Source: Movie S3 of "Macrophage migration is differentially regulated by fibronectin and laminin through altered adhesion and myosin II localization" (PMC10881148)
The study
The authors plate mouse bone marrow-derived macrophages on glass coated with different matrix proteins, mainly fibronectin or laminin 111, film them moving at random, and test what integrins, nonmuscle myosin II and the kinase ROCK do in their shape and movement.

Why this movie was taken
It is the drug-treated condition in a test of nonmuscle myosin II in macrophages on laminin. The cells are functionally wild type, on 10 µg/ml laminin 111, with 30 µM S-nitro-blebbistatin, a nonmuscle myosin II inhibitor. By the general method, drug is added at least 1 h before the experiment and kept present throughout. Single panel, relief contrast (transmitted light, grey); these cells carry no fluorescent label. There is no untreated control in this file. 20x objective; frames should be 10 min apart for at least 16 h, by the general method, but no clock is printed. Scale bar 100 µm.

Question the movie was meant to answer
How do macrophages on laminin move and change shape over time when myosin II is inhibited?

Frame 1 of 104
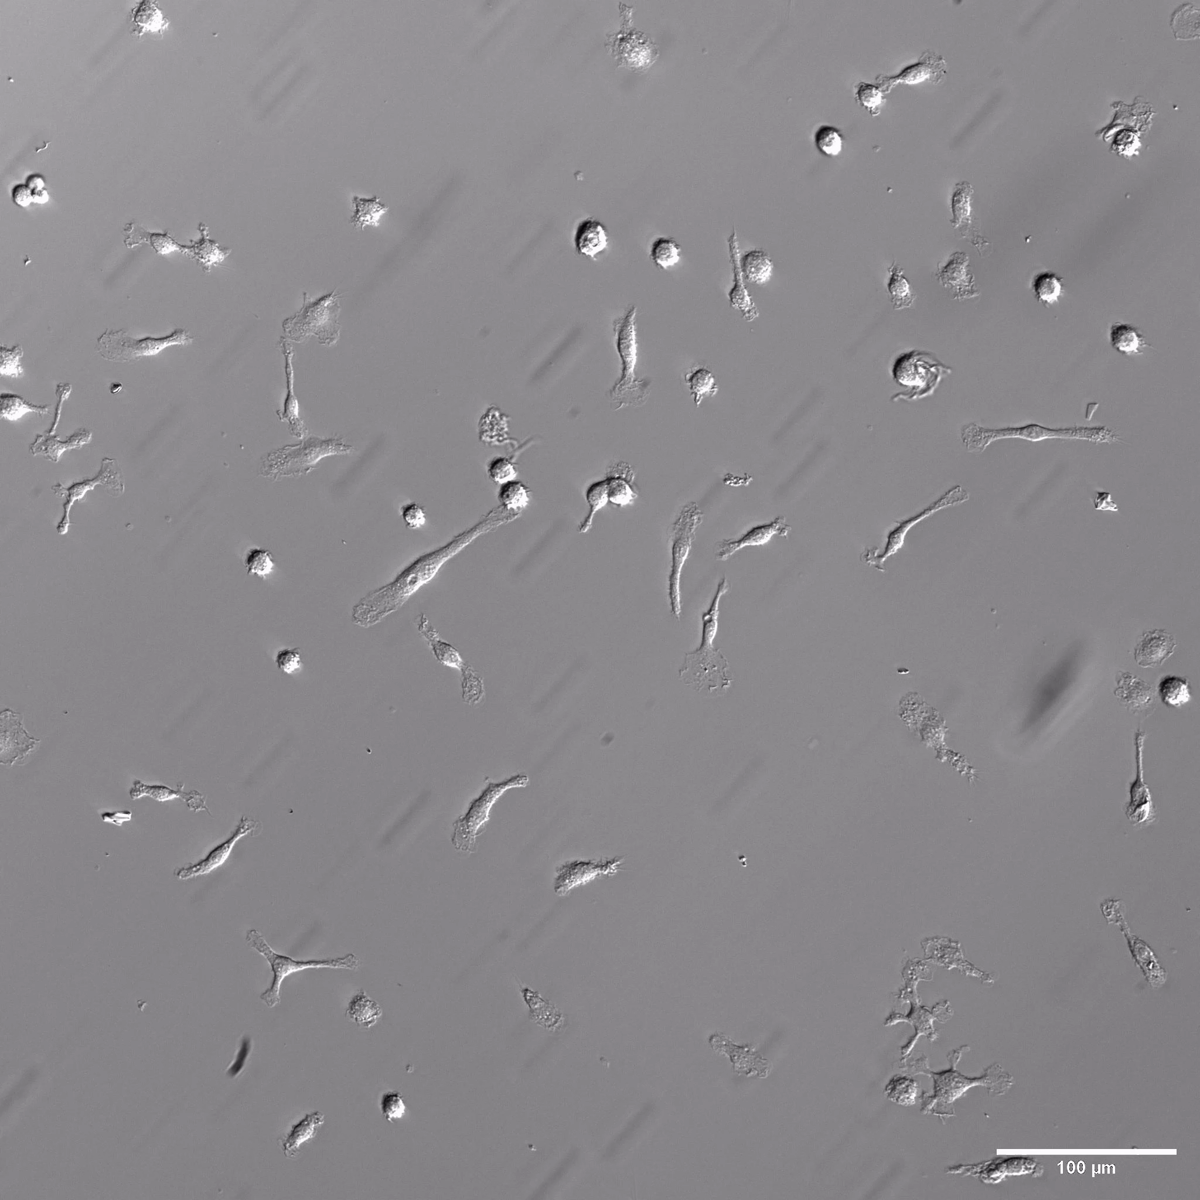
Bone marrow-derived macrophages are crawling, or about to crawl, over laminin 111 with nonmuscle myosin II inhibited. Normally, Arp2/3-driven actin polymerization pushes the front out as a ruffling lamella, integrins and other receptors grip the matrix, and myosin II, activated partly through ROCK, pulls actin filaments together to bundle cortical actin, retract the rear and suppress competing protrusions. Blebbistatin holds myosin II in a weakly actin-bound state, so protrusion can continue with little contraction. The movie therefore asks how much of macrophage shape and locomotion on laminin depends on that pulling. With drug present for probably an hour or more already, this frame is not an untreated baseline.

The population is mixed. Many cells are drawn into spindles with a thin body and a flared, ruffled lamella at one or both ends; the longest spans roughly 110 µm. One cell extends three arms and a few are branched, so several protrusions coexist in a single cell. Others remain round and tall, weakly spread or perhaps dying. Long, thin processes would fit protrusion outpacing retraction, but macrophages can also elongate without drug, and with no control here the shapes cannot be credited to myosin loss. Movement cannot be judged from one frame.

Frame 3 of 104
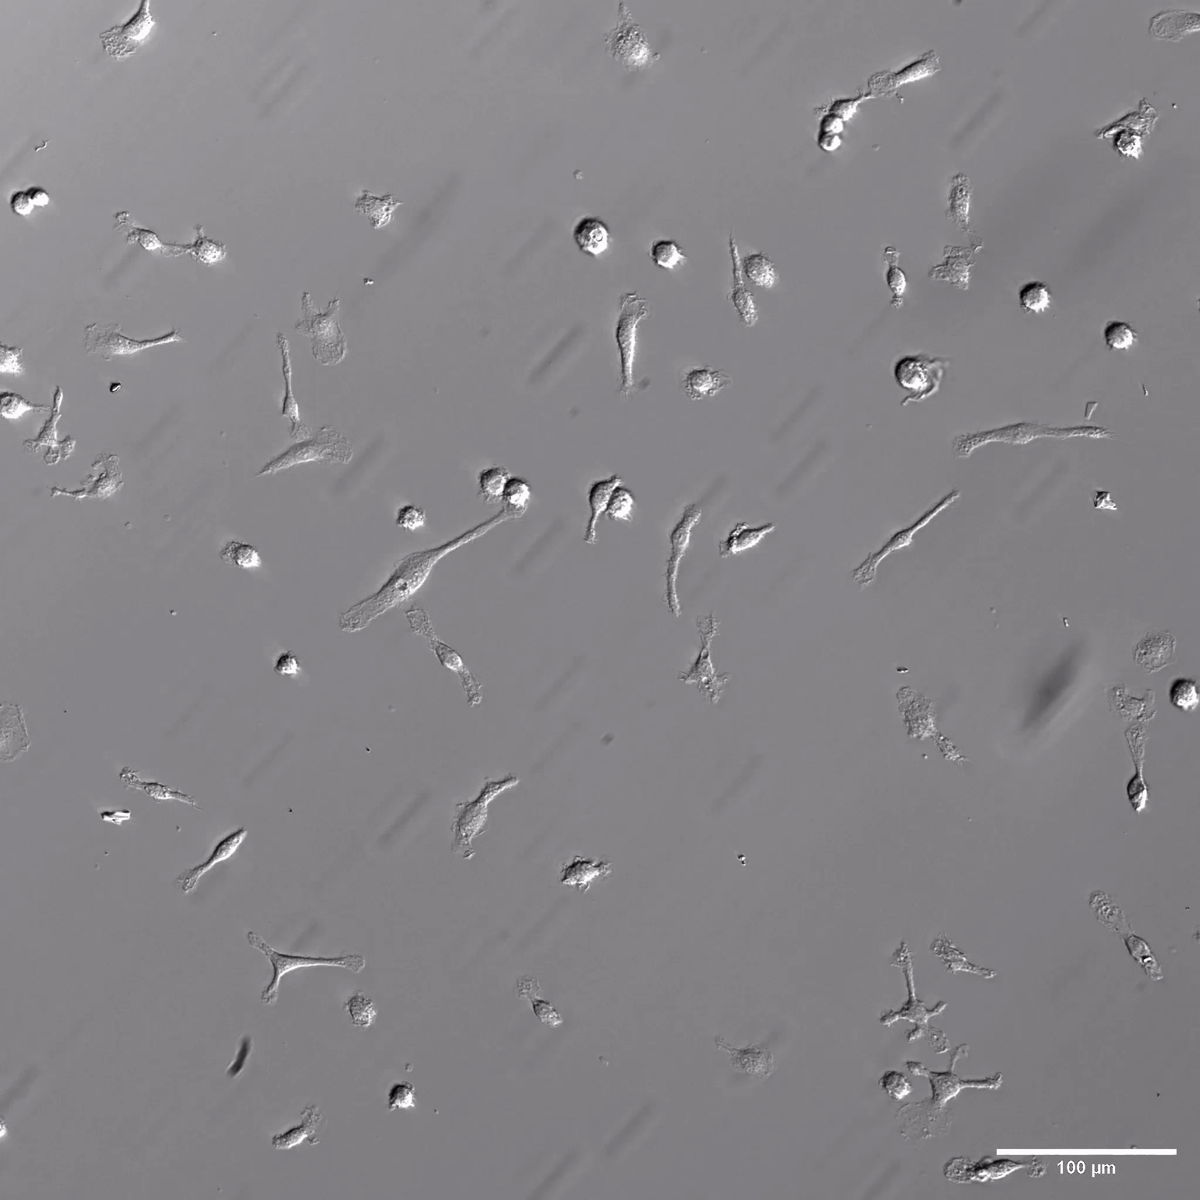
The macrophages keep remodelling their fronts over the roughly 10 min of real time since the last frame (one frame in between is a repeat), so actin-driven protrusion and turnover continue without normal myosin II activity. Several cells reverse polarity: one below the upper-left pair swaps its broad lamella from one end to the other and leaves a pointed tail where its front had been. Competition between protrusions is therefore still being resolved, probably through local Rac and Arp2/3 activity.

The longest spindle advances its front about 8 µm while its far end stays beside the round cells and its neck thins, as expected if rear release lags. Retraction is not abolished, though: a central cell loses its fan-shaped lamella and shortens its opposite process by about 20 µm. Membrane tension, adhesion turnover or residual myosin could drive this. The three-armed cell barely changes. At least one round cell now puts out a small lamella, so not all of the round cells are dying.

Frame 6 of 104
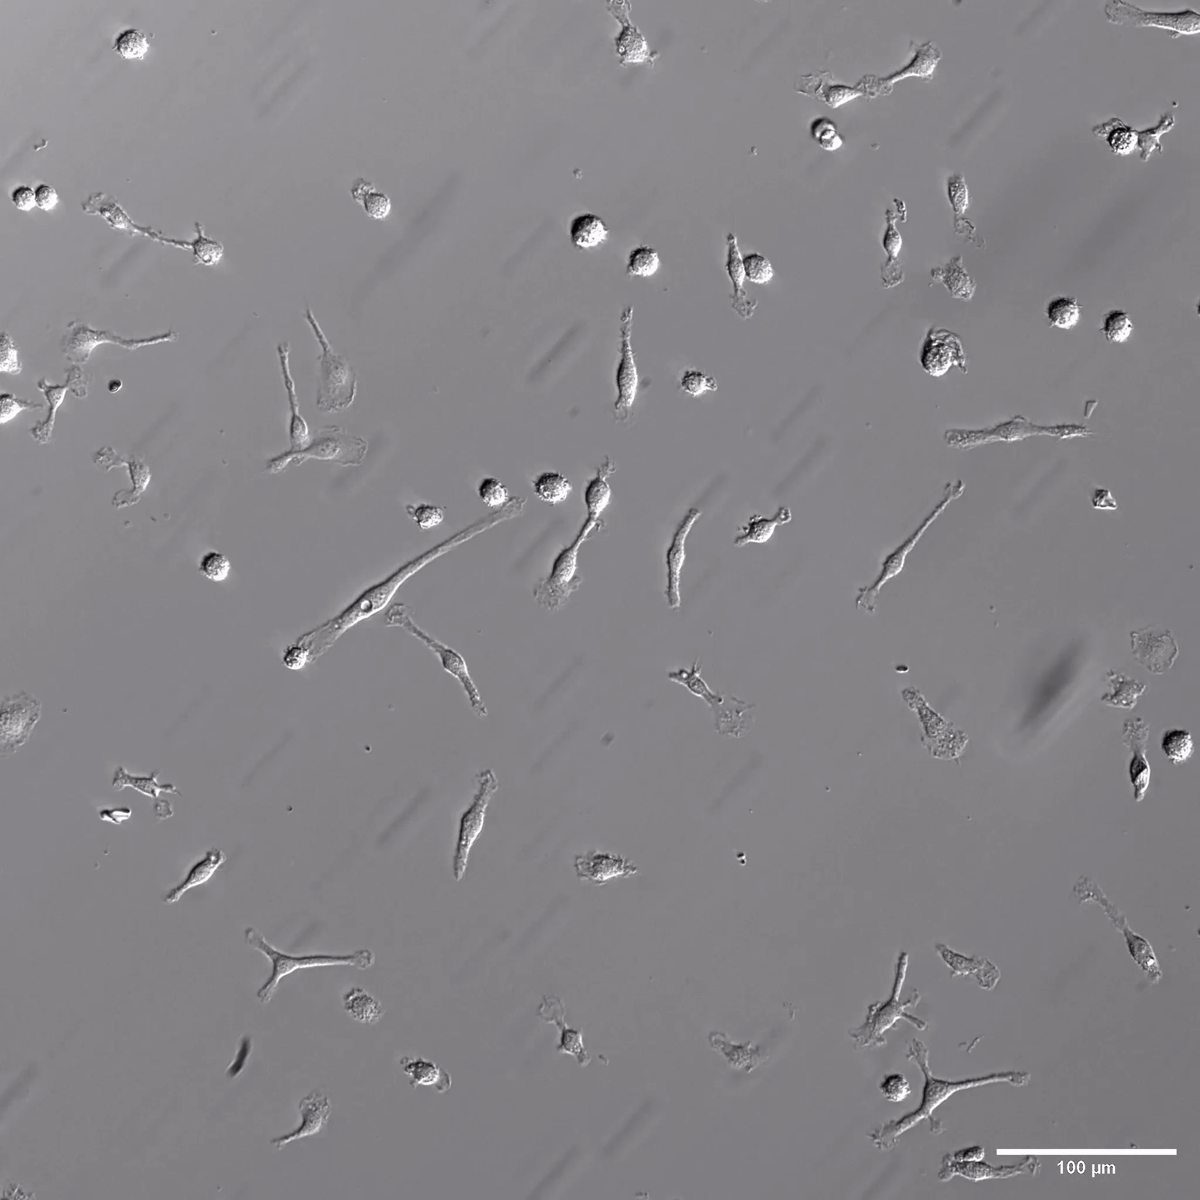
The macrophages keep protruding faster than they release their rears. The longest spindle pushes its front forward nearly 30 µm in about 30 min, to a round neighbour, while its tail tip stays put and the cell stretches to about 150 µm. The round cell beside that tip has moved away, so adhesion to laminin, rather than that neighbour, probably holds it. Weak myosin pulling would explain this, but there is no control to show it.

Front dominance is unstable: a central upright spindle swaps its broad lamella from top to bottom within 20 min, then the new lamella shrinks, with little net travel. The three-armed cell still holds its arms, while a multipolar cell near the scale bar lengthens its own.

Cells also switch between round and spread. One round cell in a central pair flattens, sends out a fan and crawls nearly 50 µm; the spread cell at the upper-left edge rounds up. Rounding here shows shape can collapse despite the drug, perhaps by adhesion loss or residual cortical tension; no division is seen.

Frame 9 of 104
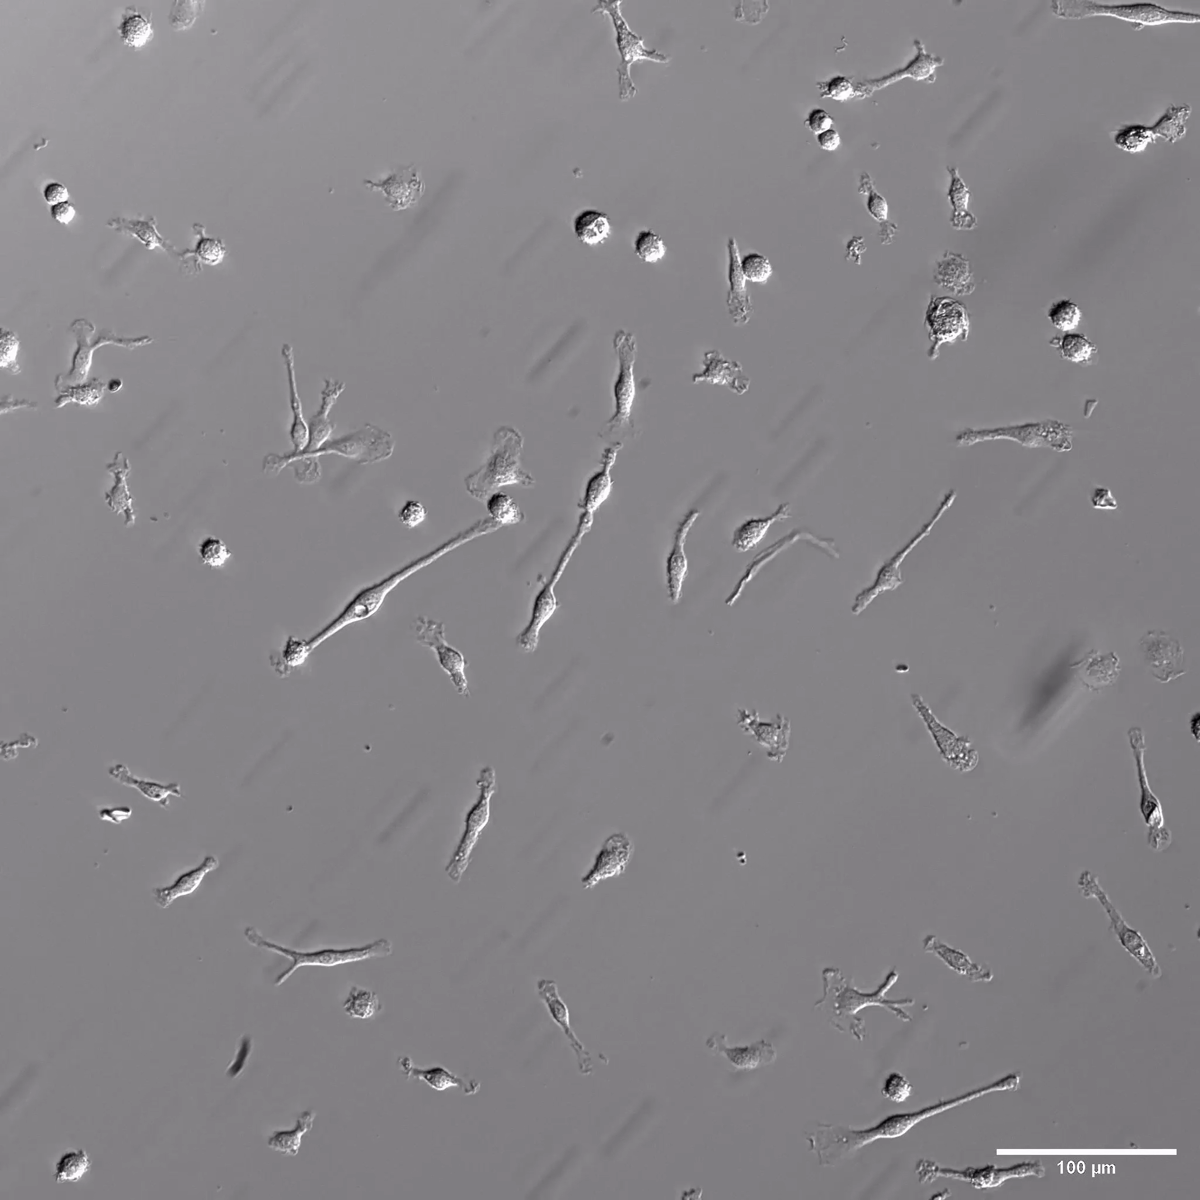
Macrophages can withdraw long processes quickly under the drug, so retraction is uneven from cell to cell rather than generally blocked. The multipolar cell near the scale bar loses its upper arm, roughly 25 µm long, within about 10 min, then lengthens along its two remaining arms into a spindle of about 115 µm. The slender cell below the longest spindle shortens from about 80 to 45 µm, and a tailed cell in the left cluster draws in its rear by about 40 µm while pushing a lamella past its neighbour. Adhesion turnover, membrane tension or residual myosin could drive this.

The longest spindle stops elongating at about 150 µm and its arms thin, probably because both ends stay attached while spread membrane is drawn in. Two touching central cells stretch apart, still linked by a narrow bridge, though contact and unfinished division look alike here.

A round cell near the spindle's upper end flattens into a broad fan within about 10 min, so rapid spreading on laminin does not require full myosin II activity.

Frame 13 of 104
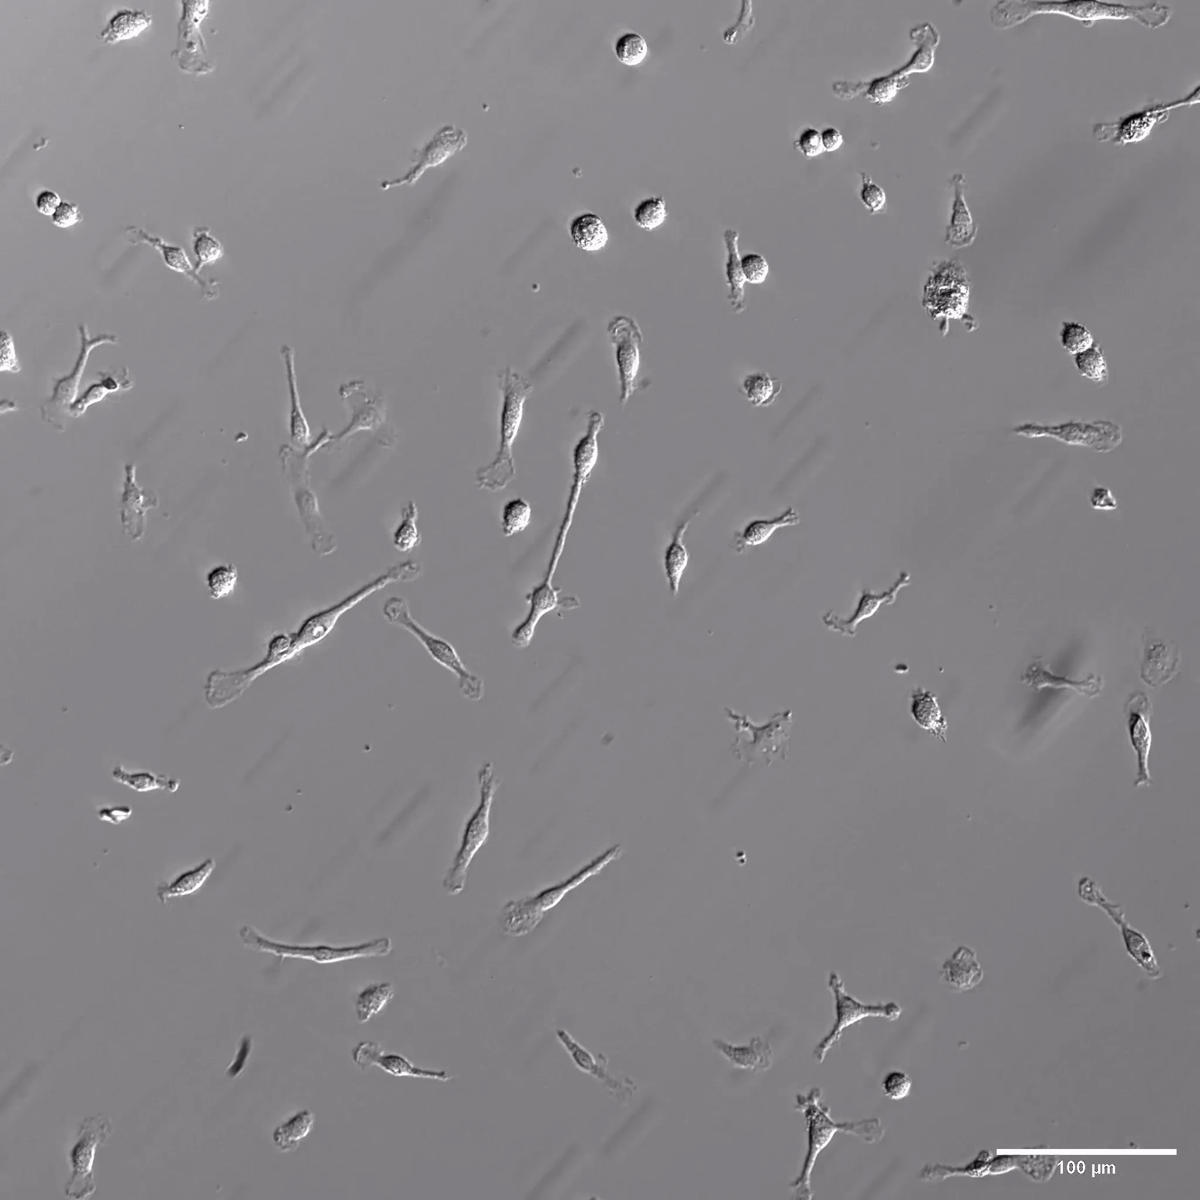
Several macrophages now simplify their shape by dropping whole arms, so strong elongation under the drug is reversible. The three-armed cell, stable until now, draws in its third arm and becomes bipolar. The roughly 115 µm spindle near the scale bar collapses to about 40 µm within 10 min, then regrows with three arms, so losing polarity does not stop actin from rebuilding fronts.

The longest spindle releases its upper end from the round cell, recoiling roughly 30 µm within one 10 min interval. This could be stored membrane or cortical tension let go as adhesion fails, or residual myosin. A lamella extends past the round cell at its opposite end, though its owner is hard to tell.

A teardrop cell in the lower centre reverses: its broad end becomes a fixed tail while the opposite end advances about 50 µm, doubling its length. Protrusion again outruns rear release. The two linked central cells separate further, and their bridge lengthens without breaking.

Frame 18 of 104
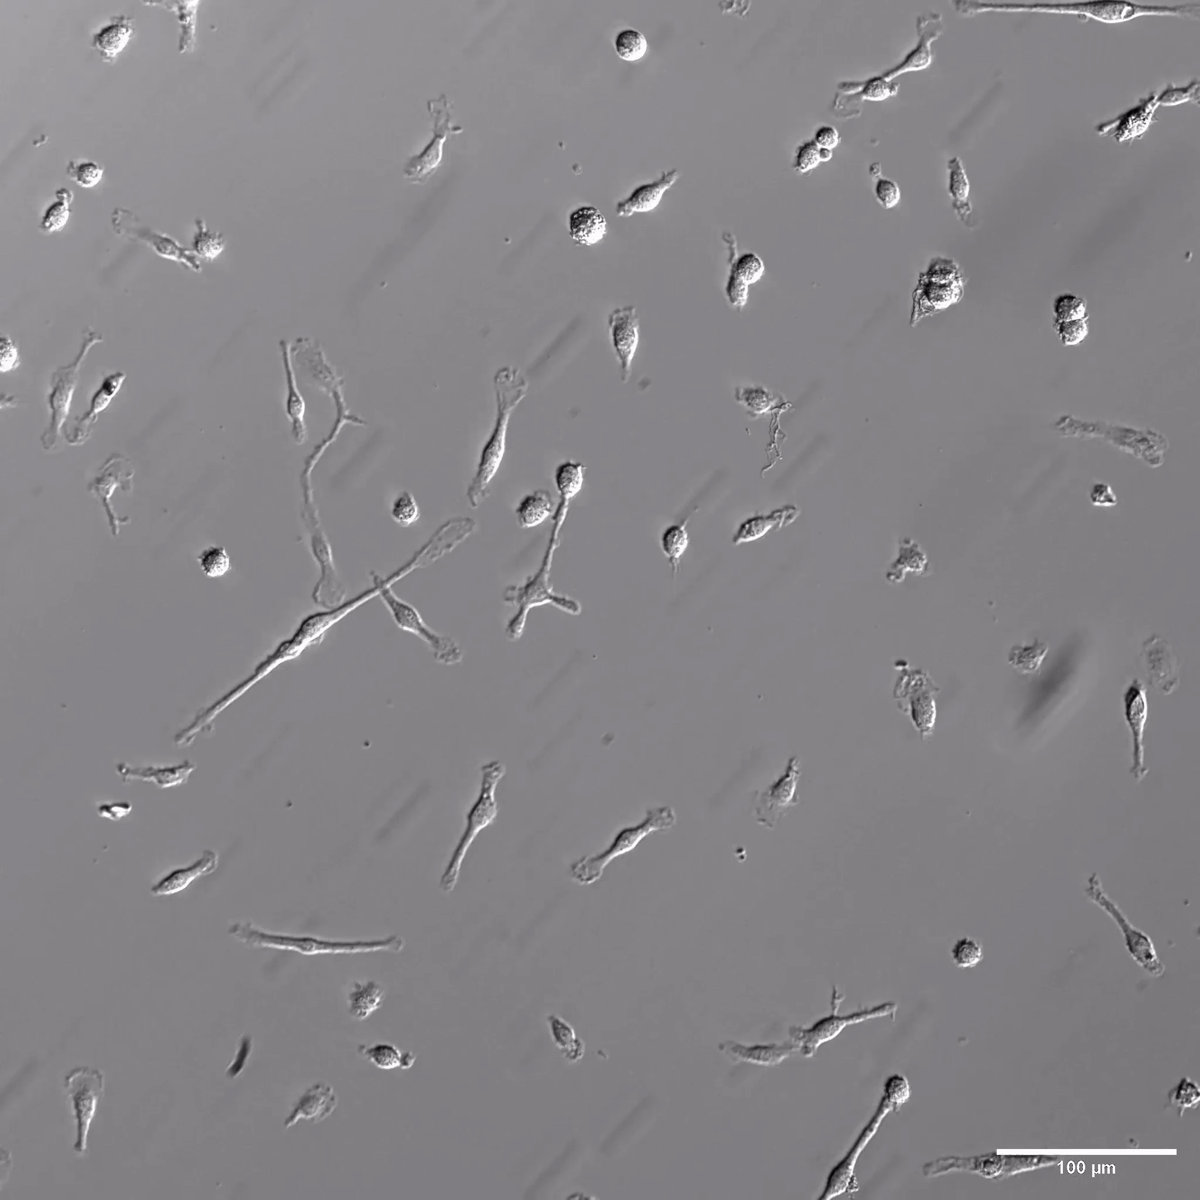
The macrophages can dismantle a front and head back the way they came, so polarity stays reversible under the drug. The teardrop cell in the lower centre loses the lamella it had just advanced and within 10 min builds a new one at its long-fixed tail. Its former front then draws in by about 60 µm over about 30 min, and the body moves over 50 µm back before the cell re-elongates to about 60 µm. The anchored rear was therefore never released here; it became the front, and the retraction that followed was gradual, which fits adhesion turnover, membrane tension or residual myosin.

The spindle that bore the round cell near its lower end grows from about 135 to 205 µm, extending at both tips. Two opposed fronts without matching retraction would fit weak contractility, though the round cell now merges with its outline, so two aligned cells remain possible.

Right of centre, a slender cell lengthens to nearly 70 µm, then collapses within 10 min toward one end and resumes ruffling, again showing that adhesion can fail abruptly. The linked central pair draws closer as its upper cell rounds; the bridge shortens from roughly 80 to 65 µm without breaking, probably through elastic tension or residual myosin. The multipolar cell near the scale bar drops its side arm and extends to a round neighbour.

